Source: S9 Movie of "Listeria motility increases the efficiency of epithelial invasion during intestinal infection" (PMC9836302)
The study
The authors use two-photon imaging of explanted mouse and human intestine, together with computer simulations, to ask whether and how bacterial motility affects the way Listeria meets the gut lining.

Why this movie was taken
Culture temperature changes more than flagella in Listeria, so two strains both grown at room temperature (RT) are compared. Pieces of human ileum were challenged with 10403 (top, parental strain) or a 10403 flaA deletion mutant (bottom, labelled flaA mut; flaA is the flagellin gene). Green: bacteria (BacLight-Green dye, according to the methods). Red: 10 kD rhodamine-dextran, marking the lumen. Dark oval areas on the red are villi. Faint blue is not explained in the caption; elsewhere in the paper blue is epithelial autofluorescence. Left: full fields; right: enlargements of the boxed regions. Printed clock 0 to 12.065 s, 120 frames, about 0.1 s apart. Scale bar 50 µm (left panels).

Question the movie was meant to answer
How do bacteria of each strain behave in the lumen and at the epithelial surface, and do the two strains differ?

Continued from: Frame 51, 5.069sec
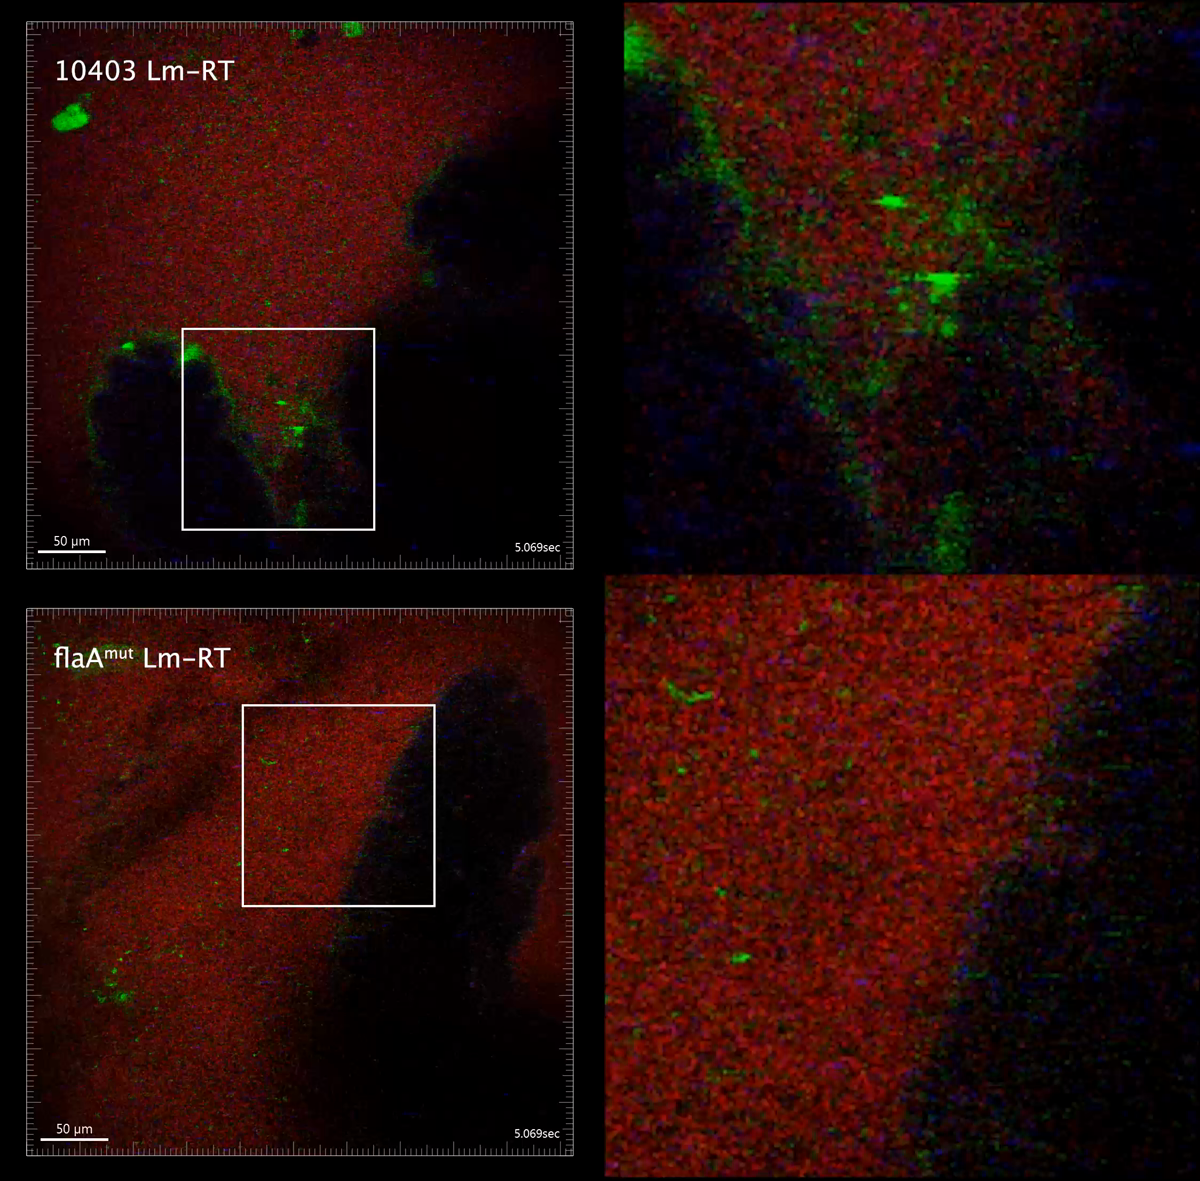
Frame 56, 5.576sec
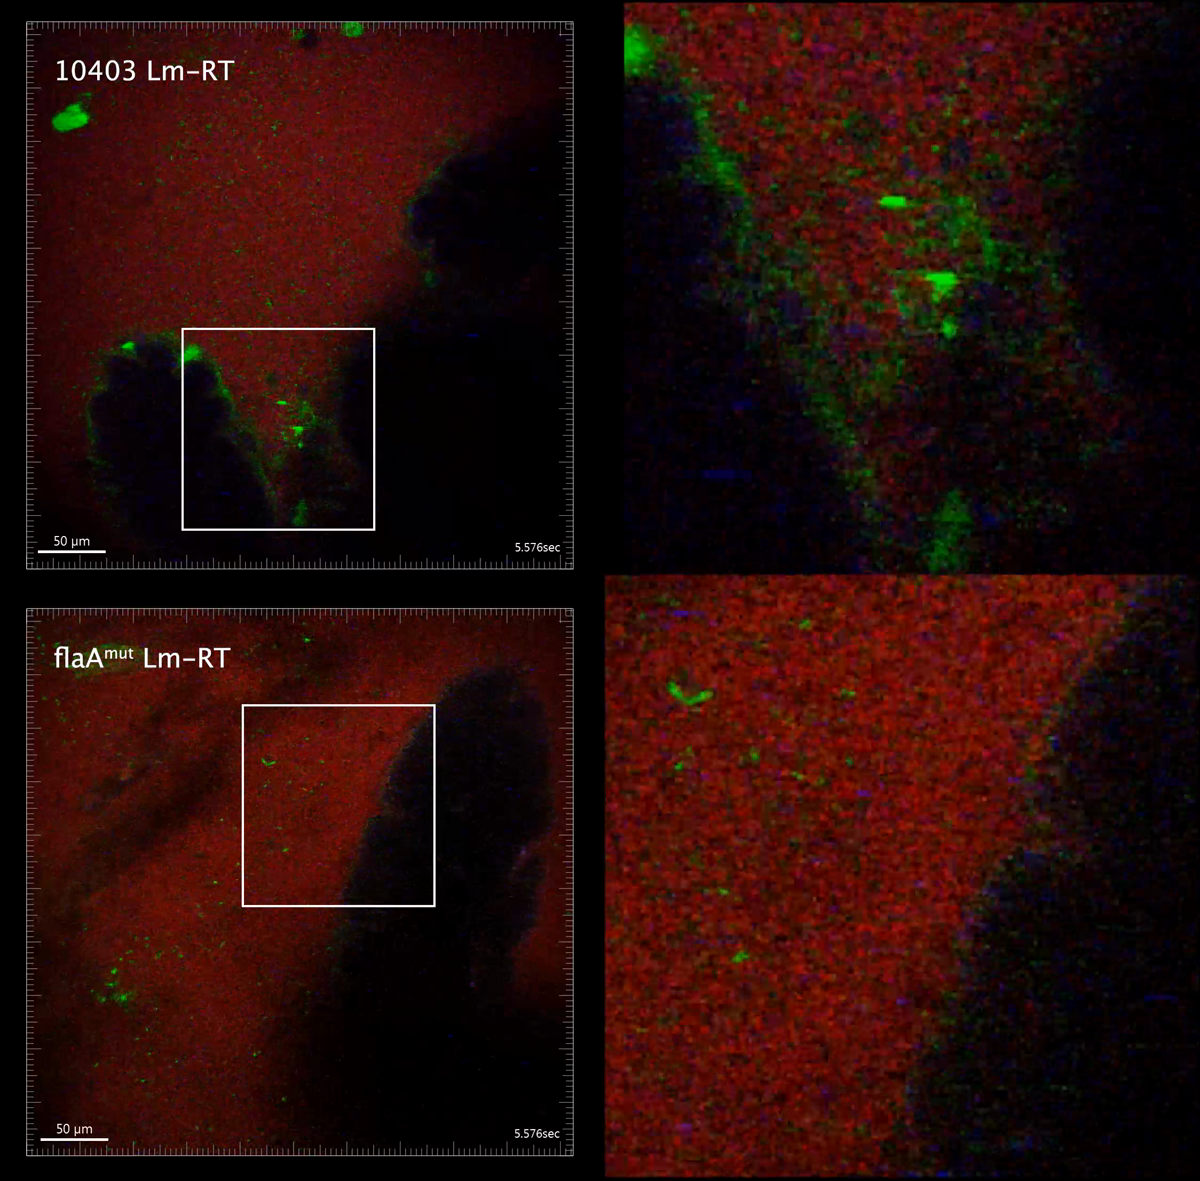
The flaA mutants still only jostle in place over this half second, in which a 10 µm/s swimmer would cover about 5 µm. The two cells nearer the villus base stay within about 1 µm. A faint cell below the small cluster strengthens over the last few tenths of a second, close to where one dropped out earlier. If it is the same cell, it has bobbed or tilted through the optical plane without being carried off, which fits diffusion or loose trapping in still fluid. The cluster's bend is sharper by the end of the interval, as a chain flexing or tilting would show, without its centre travelling.

In the parental sample, the cleft bodies, the spot beneath them and the deeper patch remain lodged. BacLight along the villus flank looks more continuous, but in a smoother frame, so I would not call it recruitment. The round dextran-poor spot stays in place, supporting a shed cell or mucus. The faint cells in the parental open lumen again turn over faster than the mutants, as swimmers passing through the plane would, although none is followed far in this half second.

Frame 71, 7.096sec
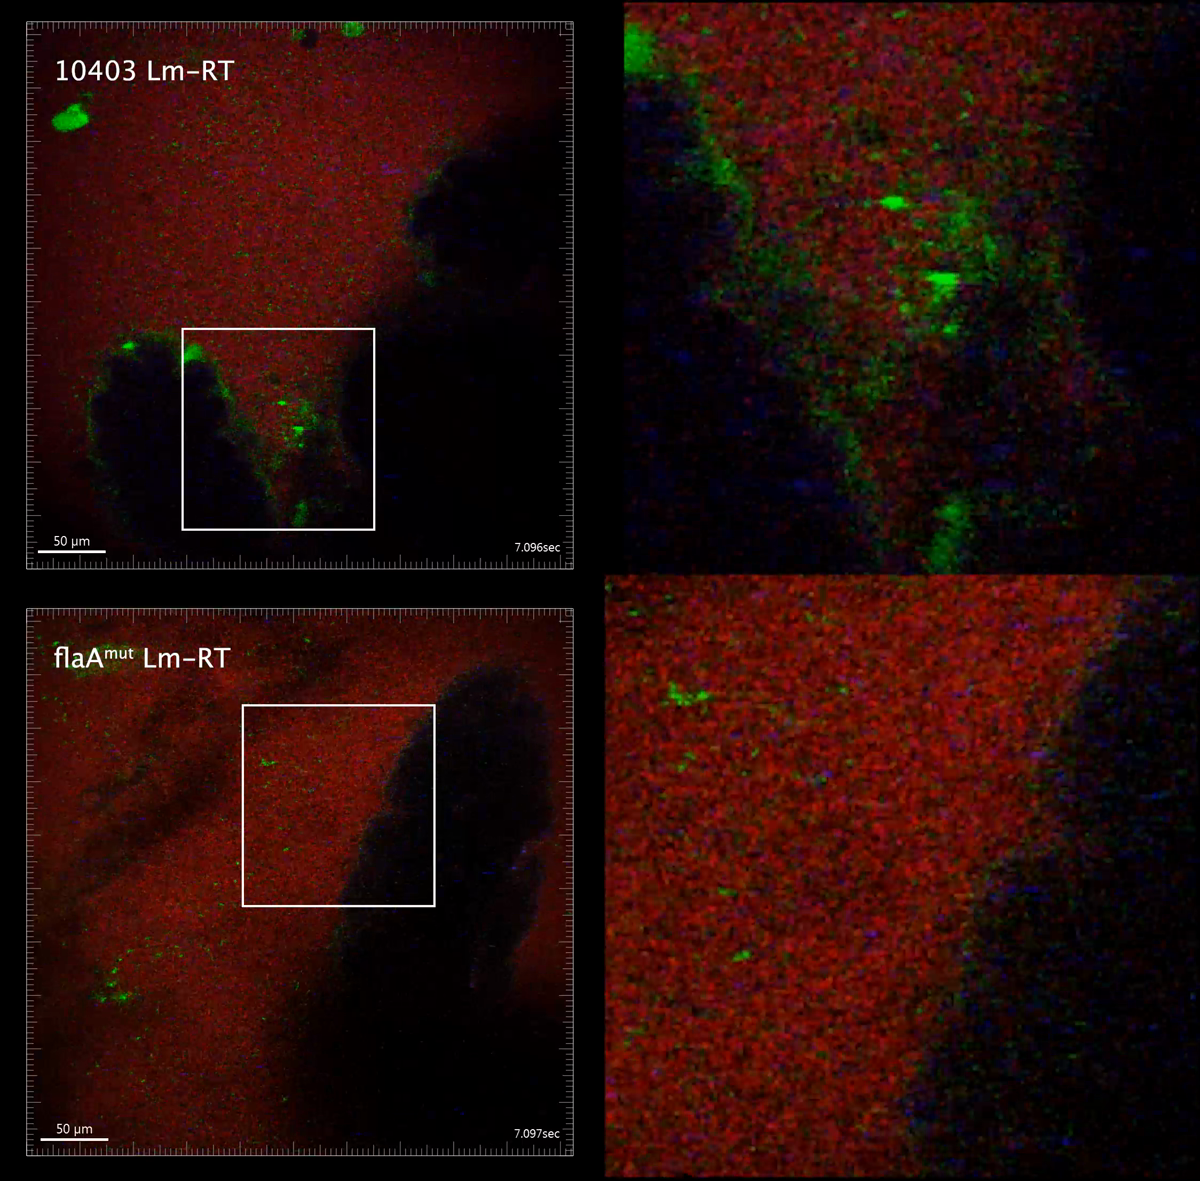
The flaA mutants are still not travelling, and this 1.5 s interval is the longest test so far: a 10 µm/s swimmer would cover about 15 µm, yet the two cells nearer the villus base stay within about 1 µm. Free diffusion of single cells would typically give 1 to 2 µm, so slight restraint by mucus is possible, but two cells cannot establish it. Fainter mutants between the small cluster and the villus brighten and dim without a path toward the epithelium. The cluster keeps its bent outline for most of the interval and looks broken up only at the end, probably from noise or focus.

In the same time, parental bacteria in the lumen above the cleft swim. One crosses about 7 µm in 0.6 s, roughly 11 µm/s, then stops abruptly and stays, as a cell that ceases swimming or meets mucus might. A dimmer one nearby covers about 7 µm on a different heading at a similar speed. The cleft bodies, the spot beneath them and the deeper patch remain lodged, and the BacLight rim shows no steady gain, so neither run adds to the surface population.

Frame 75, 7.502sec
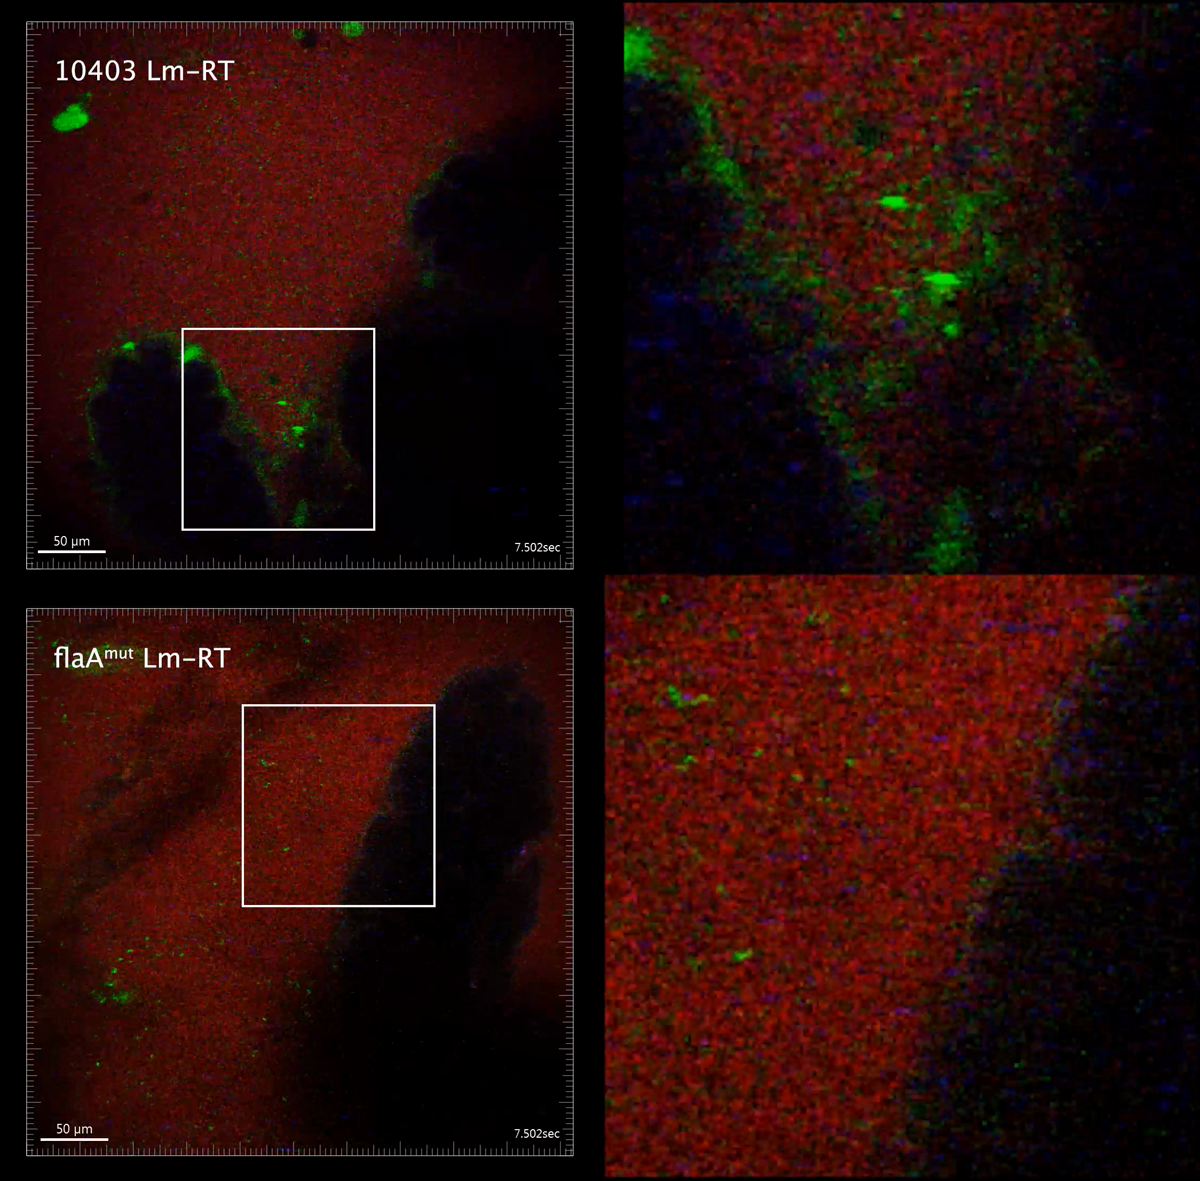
The flaA mutants still jostle without travelling; a 10 µm/s swimmer would cover about 4 µm in this 0.4 s. Of the two cells nearer the villus base, the brighter stays within about 1 µm, while its partner nearly vanishes and then returns faintly in the same place. A cell on the villus side of the small cluster also drops out for about a tenth of a second and reappears where it was. Such returns fit cells tilting or bobbing through the optical plane in still fluid, or noise, rather than departure. The cluster regains its bent outline within a tenth of a second, so its broken look was not dispersal.

In the parental sample, the cleft bodies, the spot beneath them and the deeper patch remain lodged, and the BacLight rim flickers without net gain. The dim cells in open lumen keep exchanging faster than the mutants, which fits continued swimming, but no run is long enough here to follow with confidence.

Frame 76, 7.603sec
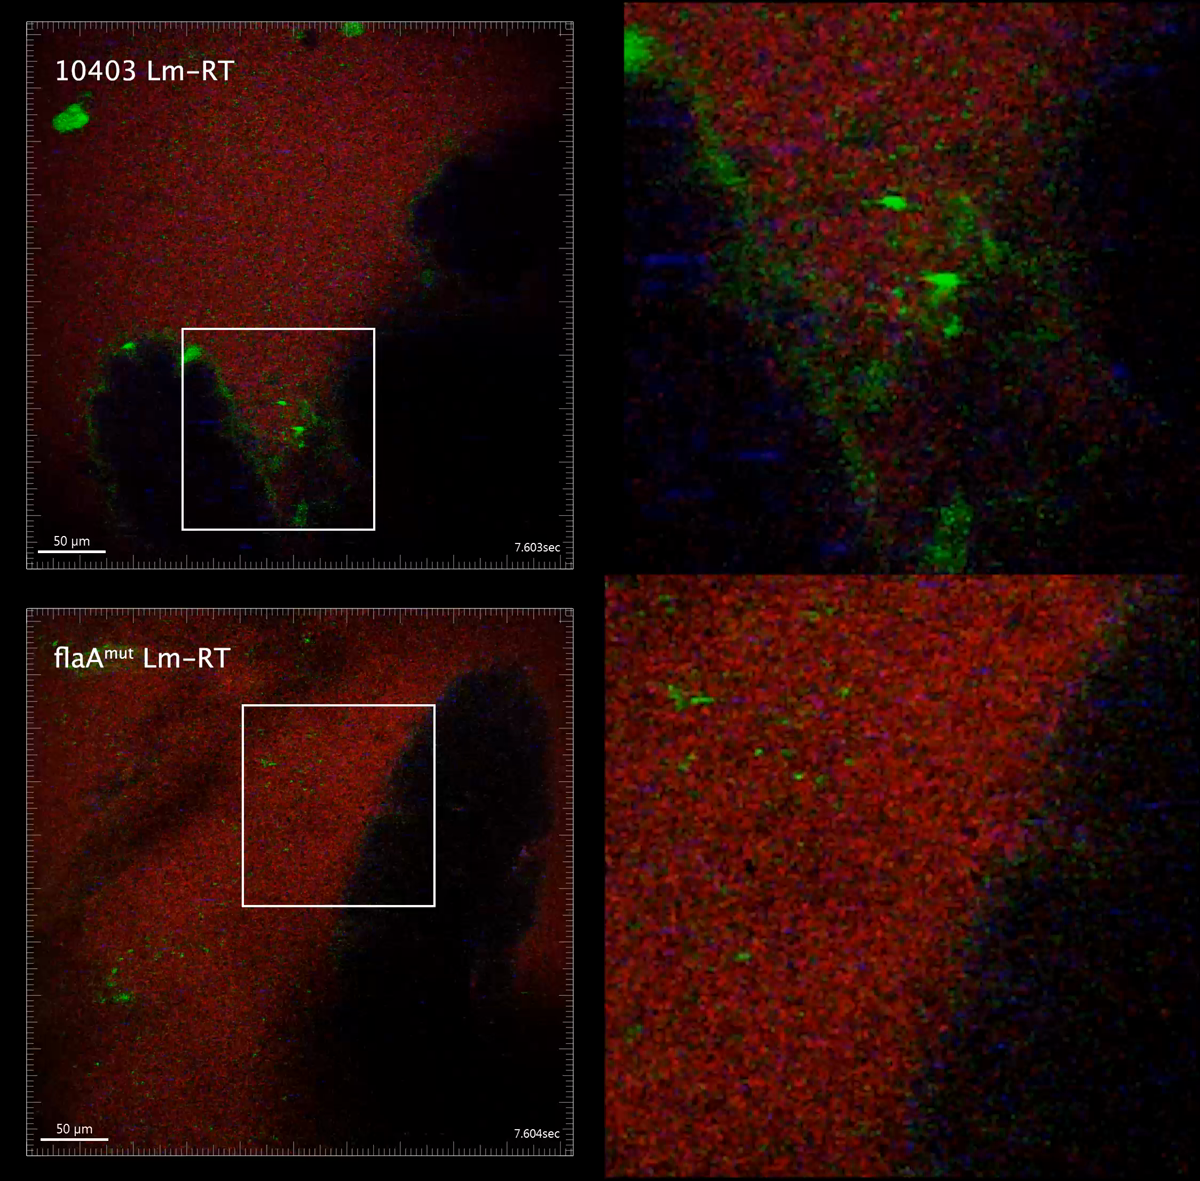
Neither strain moves measurably in this tenth of a second, when a 10 µm/s swimmer would cover only about 1 µm, so the interval adds little to the test of swimming. The flaA mutants keep their arrangement: the small cluster holds its bent outline, and three cells on its villus side and the brighter cell nearer the villus base stay in place. Two faint spots appear roughly 5 to 7 µm from cells on that villus side, but those cells are still present. Arriving from there would also need over 50 µm/s, so the spots are more likely mutants bobbing into the optical plane, or noise, which is high in this frame.

In the parental sample, the cleft bodies and the deeper patch remain lodged. BacLight signal now nearly joins the lower cleft body to the spot beneath it, which could mean one loose aggregate held in mucus, though a single frame cannot establish that. The villus rim shows no clear gain.

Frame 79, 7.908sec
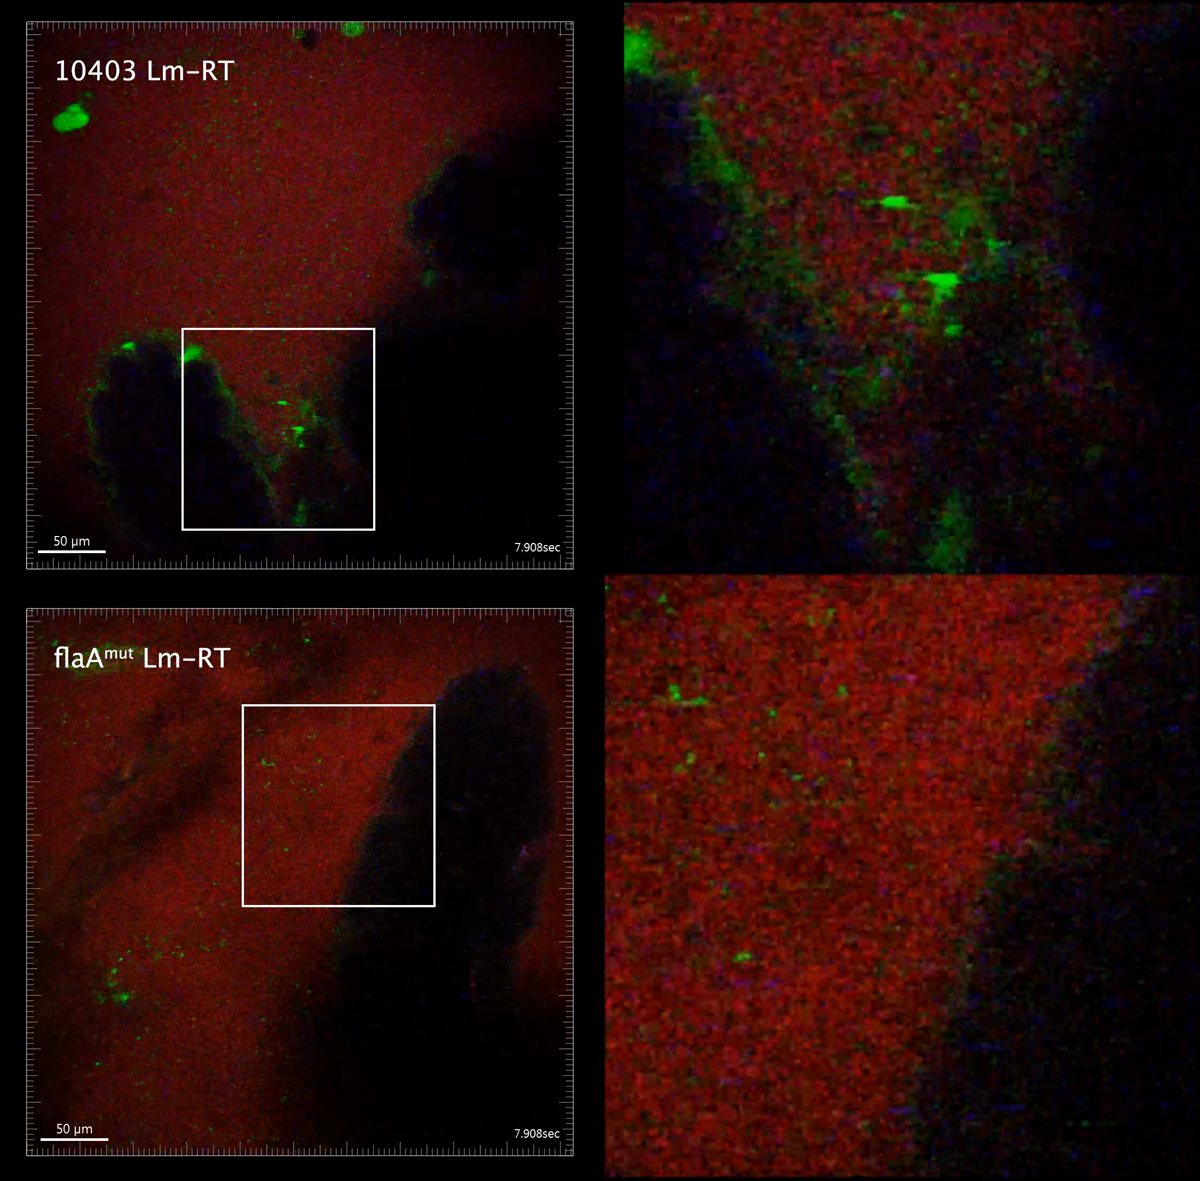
Neither strain visibly redistributes its brighter bodies over these 0.3 s, when a 10 µm/s swimmer would cover only about 3 µm. The flaA mutants continue to hold their arrangement. The cell nearer the villus base stays within about 1 µm, and a cell between the small cluster and the villus drops out for about a tenth of a second, then returns to the same place. Its neighbour on the villus side is visible until the last moment and then fades. A new faint spot appears about 10 µm from the nearest visible cell, too far to have swum in one frame interval, so it more likely bobbed into the optical plane or is noise. The cluster's outline flickers around a bend that persists.

In the parental sample, the cleft bodies and deeper patch remain lodged. The signal linking the lower body to the spot beneath it recurs but weakens by the end, so a single loose aggregate remains possible, not shown. BacLight along the villus flank shows no steady gain, and this interval is too short to follow the dim lumen cells as runs.

